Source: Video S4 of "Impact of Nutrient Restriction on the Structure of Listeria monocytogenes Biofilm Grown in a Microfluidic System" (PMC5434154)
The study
The authors grow biofilms of two Listeria monocytogenes strains isolated from pork plants (Lm76 and Lm132) in static plates and in a BioFlux microfluidic system, in full-strength or ten-fold diluted BHI medium, and compare structure and amounts of live and dead cells.

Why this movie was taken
It is part of the DNase I test. According to the methods, biofilms were first grown for 24 h at 30°C under flow (0.05 Pa), then flow continued for 18 h with fresh medium. Top section: BHI/10 without DNase I. Bottom section: BHI/10 with DNase I, 100 µg/ml, an enzyme that cuts DNA. Time-lapse phase contrast, no dye, grey levels only; the caption gives 18 h, played at 16 frames per second. Growth movies used a 10X objective and one picture every 10 min; the interval here is not stated. Strain, flow direction and scale are not given, there is no printed clock, and the band between the two sections is not described.

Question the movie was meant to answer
Does adding DNase I change what is seen on the channel surface over time, compared with the untreated section, and if so when and how?

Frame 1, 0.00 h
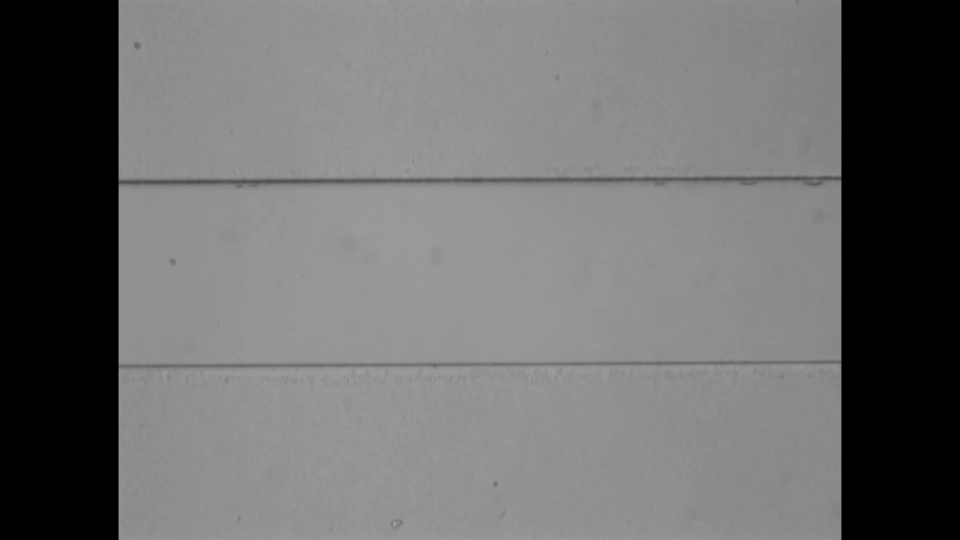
The system is a community of *Listeria monocytogenes*, a Gram-positive rod, living on the surfaces of two flow channels. Attached cells divide, and their daughters stay held to the surface and to each other by surface proteins, polymers and, often, extracellular DNA (eDNA), which in other biofilms comes largely from lysed cells. Flow brings nutrients and pulls on anything weakly held. Ten-fold diluted BHI limits growth, yet in another strain of this species biofilms grown in it depended on eDNA, while full-strength BHI biofilms did not (PMC4686886). DNase I cuts exposed DNA but leaves intact cells alone. If eDNA holds the biofilm together or helps it build, the lower, treated community should lose material or fail to develop, while the upper one continues.

At the start both communities look thin and flat. The upper and lower sections carry only a very faint grain, perhaps a sparse layer of cells too small to resolve singly, while the band between them is smooth and is probably the solid wall separating the channels. A narrow fringe of small marks lines the lower wall; it may be early settled cells or part of the device. Neither section shows clusters or a network, so this looks more like the beginning of growth than a 24 h biofilm, and no enzyme effect can be judged yet.

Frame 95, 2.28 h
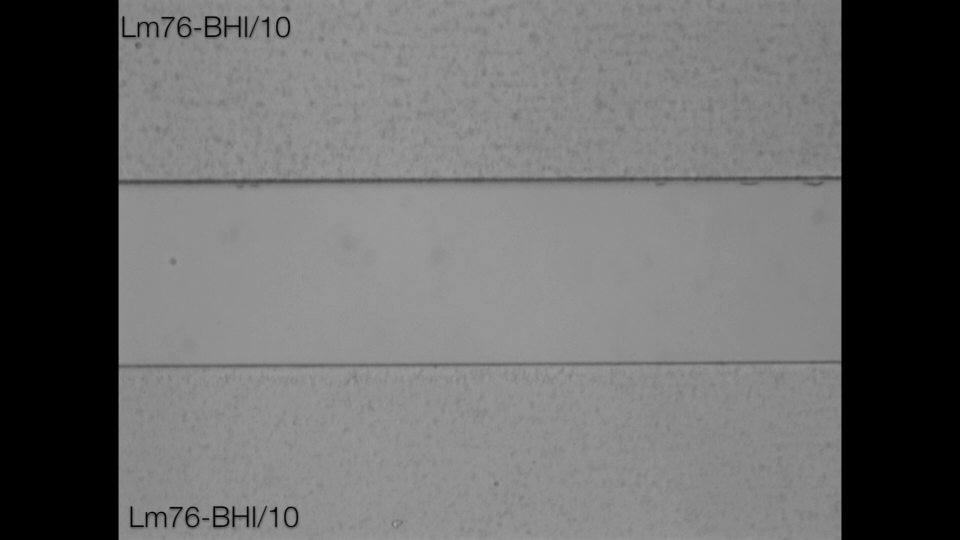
Both communities are building up on their surfaces, and at first at about the same pace. The grain contrast of each rises steadily rather than in a burst, to between two and a half and three times its starting value by about 1.4 h, as faint grain becomes dark clumps. The upper community then gains only a little more and levels off by about 1.9 h. The lower one pales slightly in one step near 1.4 h and then slowly, although its clumps keep their places, so by 2.28 h it looks finer and sparser. Many clumps line up in short rows along the channel, probably because daughter cells stay attached and flow draws chains and captured cells out along its axis. The band between the channels stays smooth, supporting its reading as a cell-free wall.

The labels now identify strain Lm76 in BHI/10 for both sections, and neither mentions DNase I, so this is probably growth before treatment. Going from almost bare to clumped within one or two likely doublings also hints that real time runs longer than the stated hours. The late upper–lower difference could reflect focus, seeding or flow, and cannot be credited to the enzyme; nothing shows mass detachment.

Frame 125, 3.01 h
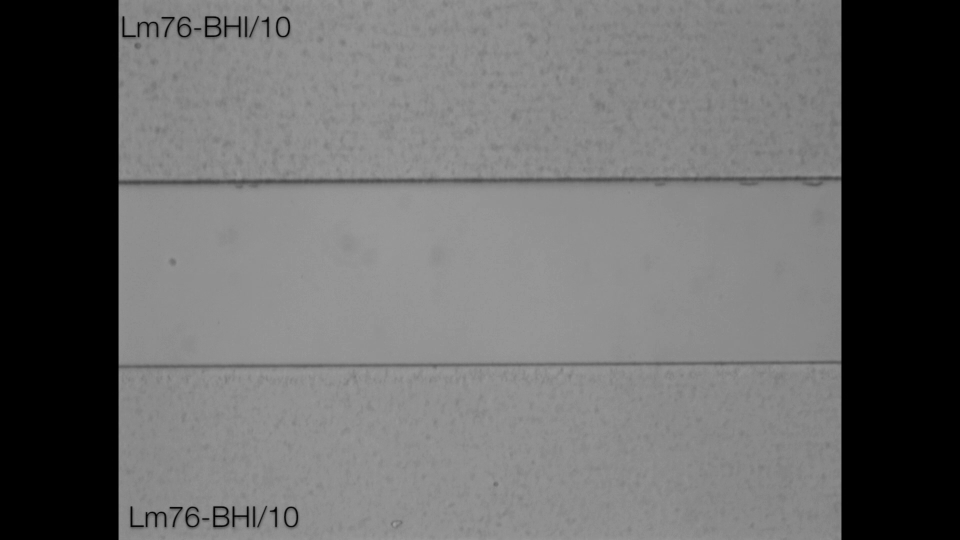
Both communities are holding steady: the same clumps and short rows stay in place in the upper channel, and the lower one keeps its finer, sparser texture. The small overall changes in brightness also affect the cell-free band, so they are illumination rather than biology. Clumps that keep their positions must be anchored firmly enough to resist the flow, though the frames cannot show whether proteins, polymers or eDNA do the holding. The cells may still be dividing slowly on dilute medium, with daughters washed away about as fast as they form, but at this magnification that would look the same as stalled growth.

The plateau makes it doubtful that the earlier rise was exponential growth alone, which would not normally stop so soon; nutrient limitation, loss to flow or a focus shift may all have contributed. The lower biofilm is not visibly detaching, and with both labels still reading only BHI/10, there is no sign yet of a DNase effect.

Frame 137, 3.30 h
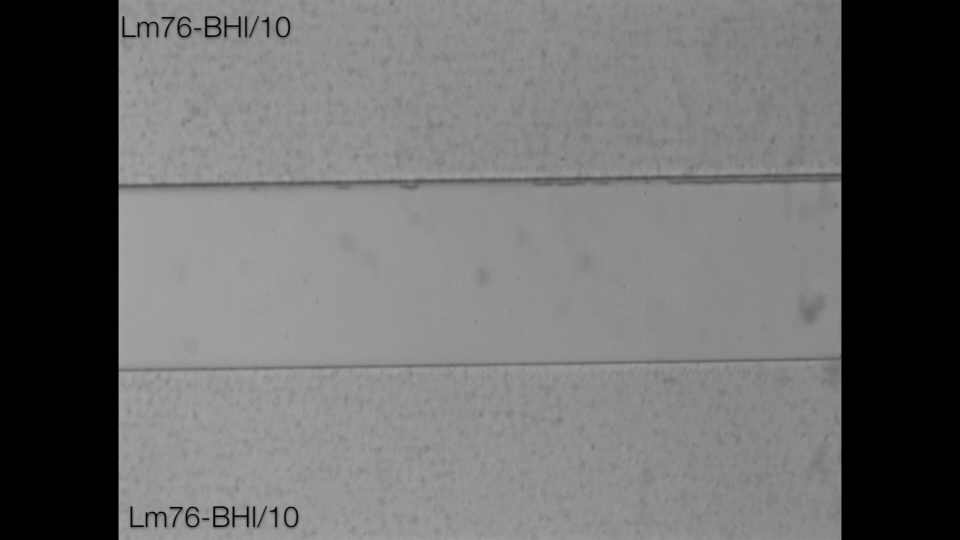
The movie now looks farther along the same two channels, so the change should not be read as sudden growth or loss. It dissolves into a view displaced by a little over half the field: the wall marks keep their spacing but move together, and clumps in the shared part, somewhat under half, match those seen before. That persistence shows that at least some upper and lower clumps are anchored in place; the rest of the view is a neighbouring patch.

Here Lm76 carpets both channel surfaces with fine clumps and short rows along the channel, without large towers or bare patches. The lower community looks coarser and closer to the upper one, and the fringe along its wall is less obvious. Sharper focus probably adds to this, since the cell-free band is crisper too. It weakens the idea of a lasting upper–lower difference, which may have reflected local seeding or focus.

The switch may mark the move from initial growth to the flow test, but that is a guess, since both labels still read BHI/10. The similar communities offer a useful baseline: cells remain attached in both, with no DNase effect evident. Elapsed time may not be continuous across the switch.

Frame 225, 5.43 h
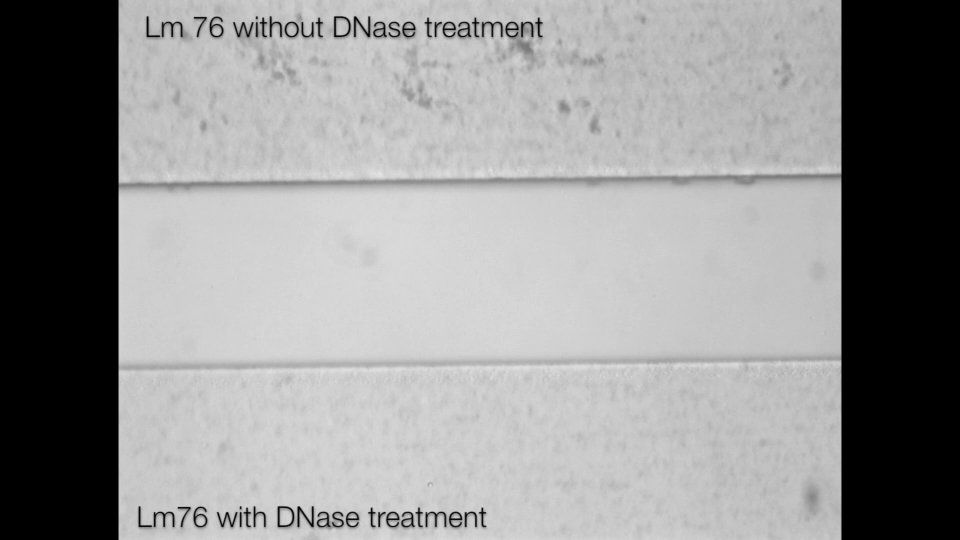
Lm76 now enters the DNase test itself. Before this, the two untreated communities barely changed: their fine clumps and short rows held in place, while one small clump settled in the upper channel and crept slightly along it, probably a loosely held aggregate pushed by flow. The labels then change to without and with DNase as the view dissolves to another part of the channels, so this later switch, rather than the one at 3.30 h, marks the labelled start of treatment. Its new view includes a blurred dark mark near the downstream end of the treated channel, probably something stuck out of focus.

Only fine clumps and short rows are present in the untreated channel just after the dissolve. By about 5.34 h large irregular aggregates have come in at one end, and by 5.43 h they have moved on as a group, keeping their arrangement. They therefore arrived ready-made, probably torn from biofilm upstream, rather than growing or being caught here. The DNase-treated biofilm keeps only fine clumps and short rows; chance supply from upstream could explain the difference. It has not visibly stripped away; its paler look partly reflects softer focus and brighter light.

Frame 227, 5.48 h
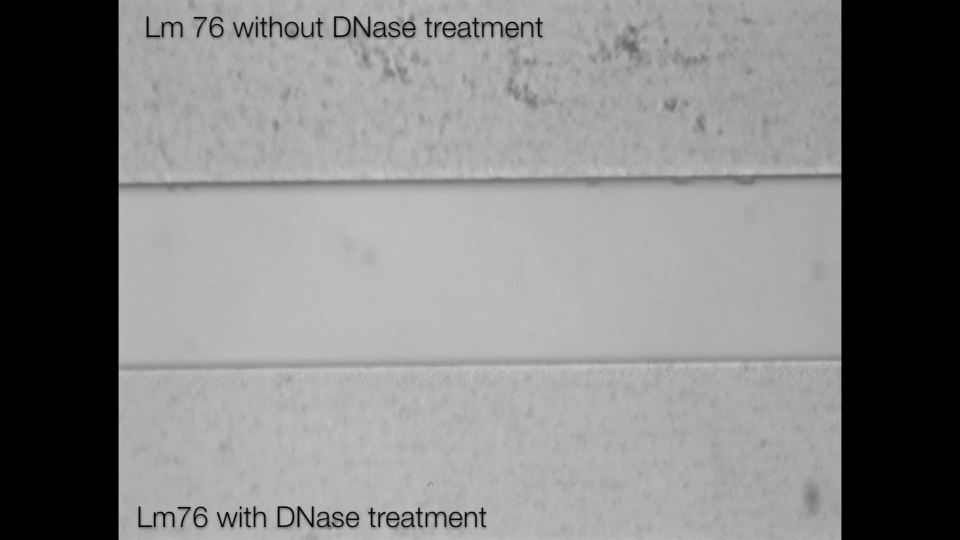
Large aggregates of untreated Lm76 are travelling along the channel over a biofilm that stays put. The pieces have all moved the same way, probably downstream, by about a seventh of the field, keeping their shapes and spacing to within a few per cent. The fine clumps and short rows beneath them hold their places, so it is not the attached layer that slides. At least one small clump nearer the wall covers only about two-thirds of that distance, as expected if it rides lower in the shear or touches the surface more. The walls and the treated biofilm also stay still, ruling out stage drift.

Cells within each piece evidently hold each other better than they now hold the surface, so drag moves the pieces without scattering them. In other biofilms eDNA helps provide such cohesion, but nothing here tests that. The near-equal speeds fit a loose train of material released upstream, perhaps in one event.

The treated community shows no visible loss, and the dimming affects the whole field.

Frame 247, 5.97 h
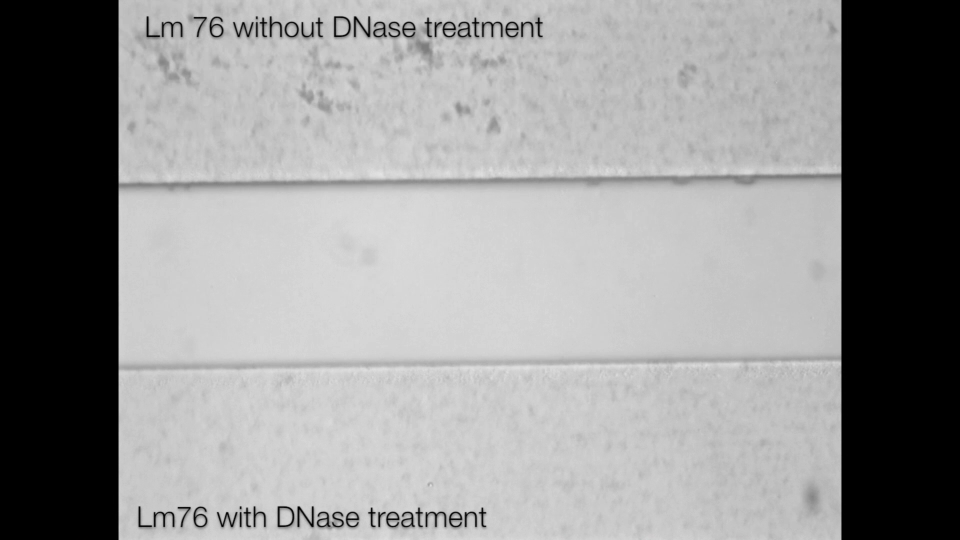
The untreated Lm76 channel is almost certainly showing the same passage of aggregates again, because the movie replays this recording rather than following the biofilm further. The aggregates first move on along the channel. After a dissolve at about 5.65 h with doubled walls, the same walls return without large aggregates. Clumps then come in, and by 5.97 h the group seen at 5.48 h is back, its arrangement nearly unchanged but farther upstream, matching an earlier moment of the first pass clump for clump. Aggregates reversing against the flow or reassembling in the same pattern is far less likely, so this is not a second, independent event, and elapsed time is not continuous.

The rerun does support transport: large aggregates enter a field that held only fine clumps, too fast for growth, and keep their spacing, so something holds their cells together. Whether eDNA does so remains a guess.

The treated community keeps its fine clumps and short rows, with no visible sliding or loss. DNase may prevent cohesive aggregates, but uneven seeding upstream could give the same contrast.

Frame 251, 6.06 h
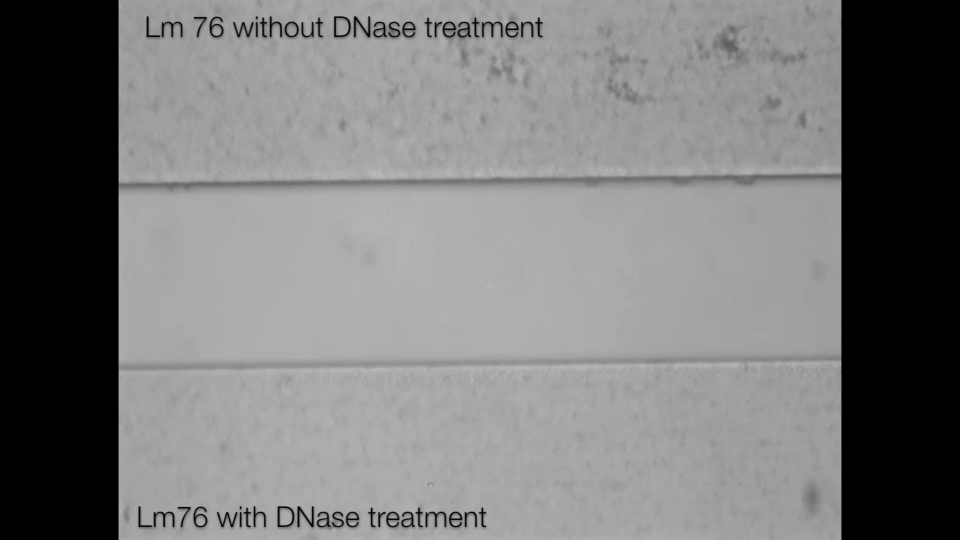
The untreated Lm76 aggregates are passing through the channel rather than building a biofilm there. The main group travels about two-fifths of the field in the same direction as before, one clump ahead of it leaves view, and only fine clumps and short rows remain behind, still in their old places. Most aggregates keep their outlines, so cells within each are well bound, probably by matrix or surface contacts; eDNA's role remains untested.

The pieces behave as separate rafts. Most large ones cover nearly the same distance, but the rearmost slowly closes on its neighbour, and a small trailing clump covers only about 70% of the main group's distance although a clump equally far from the wall keeps pace. Different heights above the surface, or different surface drag, would explain this.

The treated community holds its fine texture without visible stripping. A small dark mark at its upstream edge may be an arriving clump, but is too isolated to interpret. The dimming spans the whole field, so it does not indicate cell loss.

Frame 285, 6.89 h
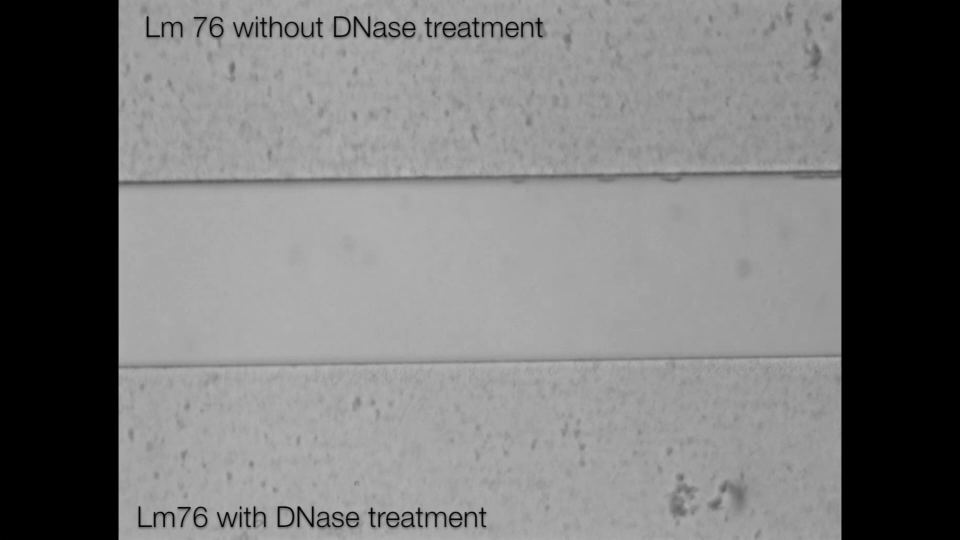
Clumps of Lm76 are now travelling through both channels, so DNase-treated cells can also hold together. In the untreated channel, aggregates keep arriving, peak around 6.33 h as a long, broken band far from the wall, then thin to a few stragglers. In the treated channel, the first clear clumps enter at about 6.26 h, a dense stream of aggregates passes between about 6.45 and 6.70 h, and a small pair crosses at the end. This turnover is too fast for growth and suggests pieces shed upstream, passing over cells that stay attached.

This corrects my suggestion that DNase prevents cohesive aggregates. Proteins or polymers may bind these clumps, or their eDNA may be shielded. DNase could even be loosening pieces upstream, but untreated shedding shows that flow alone could suffice.

The attached layers are not visibly stripped. Their sharper grain at the end comes with sharper walls, so it reflects focus rather than growth, and the shift of the walls by about a tenth of the field is stage movement.

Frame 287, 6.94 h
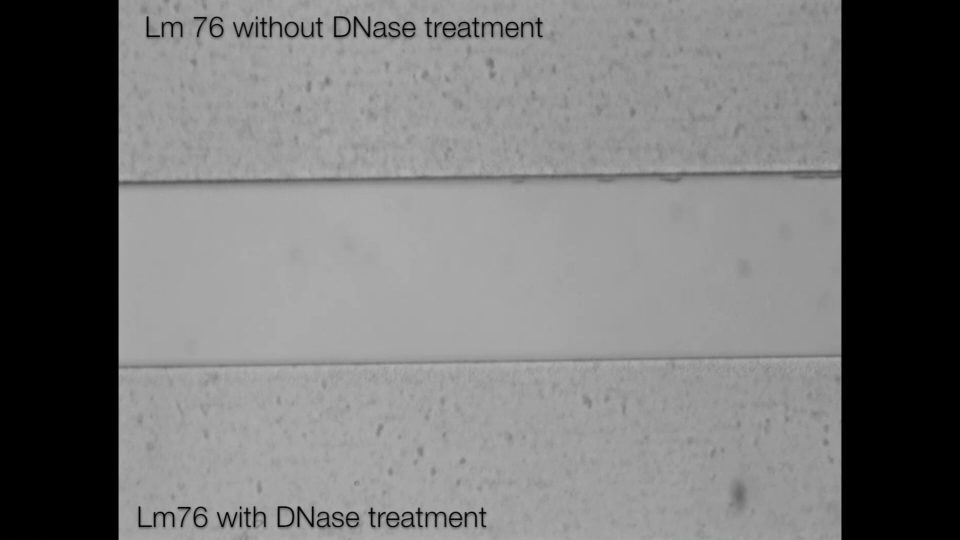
The flow is clearing the last large aggregates from both Lm76 channels while smaller clumps keep moving. The untreated aggregate nearest the downstream end and the treated pair are gone from their places, probably carried out of view. The compact, blurred mark left near the pair's position is not a new arrival: it has been there since the labels first named DNase, and shifts only when the walls do, so it is something fixed out of focus, probably debris or a defect of the device.

Small treated clumps seem to move too: a column of them reappears about a third of the field downstream with similar spacing. The fainter grain beneath, including marks beside the wall, stays put, so a thin attached layer probably persists under loose cells. I was therefore wrong to count all the fine clumps as attached.

Similar turnover in the untreated channel makes shear and weak attachment sufficient explanations. Passing clumps do not measure DNase-driven loss, and the attached layer is not visibly stripped.

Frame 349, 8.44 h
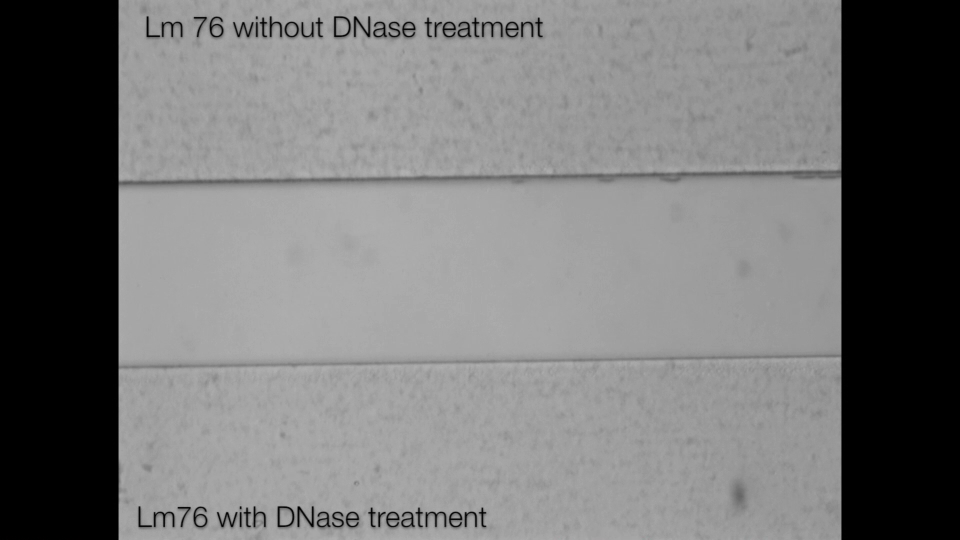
Loose Lm76 clumps keep crossing both channels in bursts while a thin attached layer stays behind. In the untreated channel, aggregates cross the far side around 7.18 and 7.45 h, another comes at about 7.93 h, and almost none remain by 8.20 h. The treated community sends a small cluster through at about 7.18 h and then, at 7.52–7.62 h, the largest single piece of this interval: a dense, lobed aggregate that enters upstream, passes mid-channel and leaves. Its small clumps thin by about 7.69 h and stay sparse. Such bursts fit patches upstream giving way to drag, one at a time; chance failure would explain them in either channel, so they do not by themselves show enzyme action.

Beneath this traffic, faint marks in the untreated layer hold their places throughout, and one elongated clump near its downstream end stays from about 7.6 h, so some cells or clumps resist the shear. The treated grain also persists, without bare patches, and the blurred mark in that channel remains where it was.

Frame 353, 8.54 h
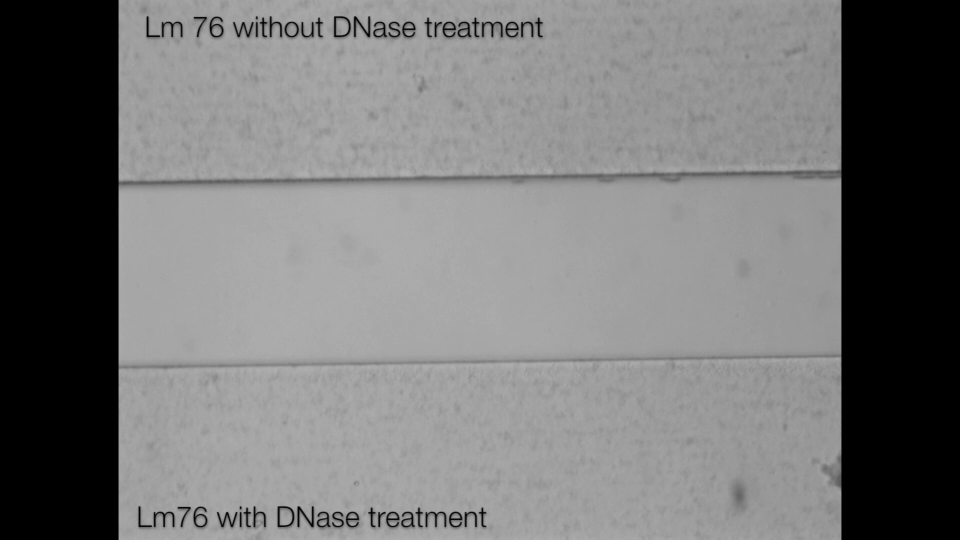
The DNase-treated Lm76 community is still shedding, and the piece it releases is a large, cohesive one, the second such after that at about 7.57 h. A lobed aggregate, with a small clump just ahead of it that was already at the upstream edge, reaches mid-channel by 8.49 h and is leaving downstream by 8.54 h. It arrived assembled, so it was probably torn from biofilm upstream. A smaller clump nearer the wall covers only about 70% of its distance, as expected if the larger piece reaches higher into faster flow or touches the surface less.

Loose material is therefore not exhausted upstream. Even under the DNase label, something holds these cells together: proteins, polymers or eDNA the enzyme cannot reach.

The untreated channel gains only a small clump, while its elongated clump stays anchored. Both attached layers persist without visible stripping.

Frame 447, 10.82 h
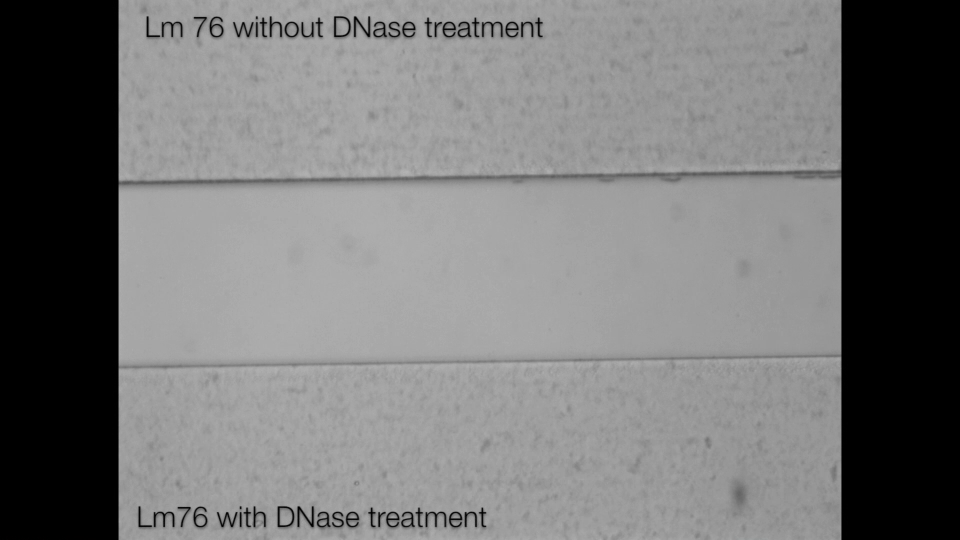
The DNase-treated Lm76 community sheds its longest burst while the untreated one has gone almost quiet, reversing the earlier balance. The large treated aggregate is gone by about 8.6 h. After a lull, a big, loose, diffuse aggregate crosses at about 9.6 h; compact aggregates follow from about 9.95 h, are spread along the channel by 10.07 h, and dwindle to smaller pieces at 10.43 and 10.82 h. They arrive too fast for growth, so biofilm upstream probably gave way in patches.

A second, subtler change begins with this burst. From about 9.9 h the fluid of the treated channel alone slowly darkens, by about 2% by 10.82 h, and a fine grain in it is different in every frame, unlike the fixed clumps below. It is probably filling with suspended cells or tiny groups, either released upstream or multiplying in the medium supply. Slow cutting of eDNA at the base could release both clumps and single cells, but with one channel, chance failure or a turbid supply fits too.

The untreated channel carries only an occasional small clump, and its elongated clump stays anchored. Beneath the traffic, the treated layer still keeps its pattern, with no bare patches.

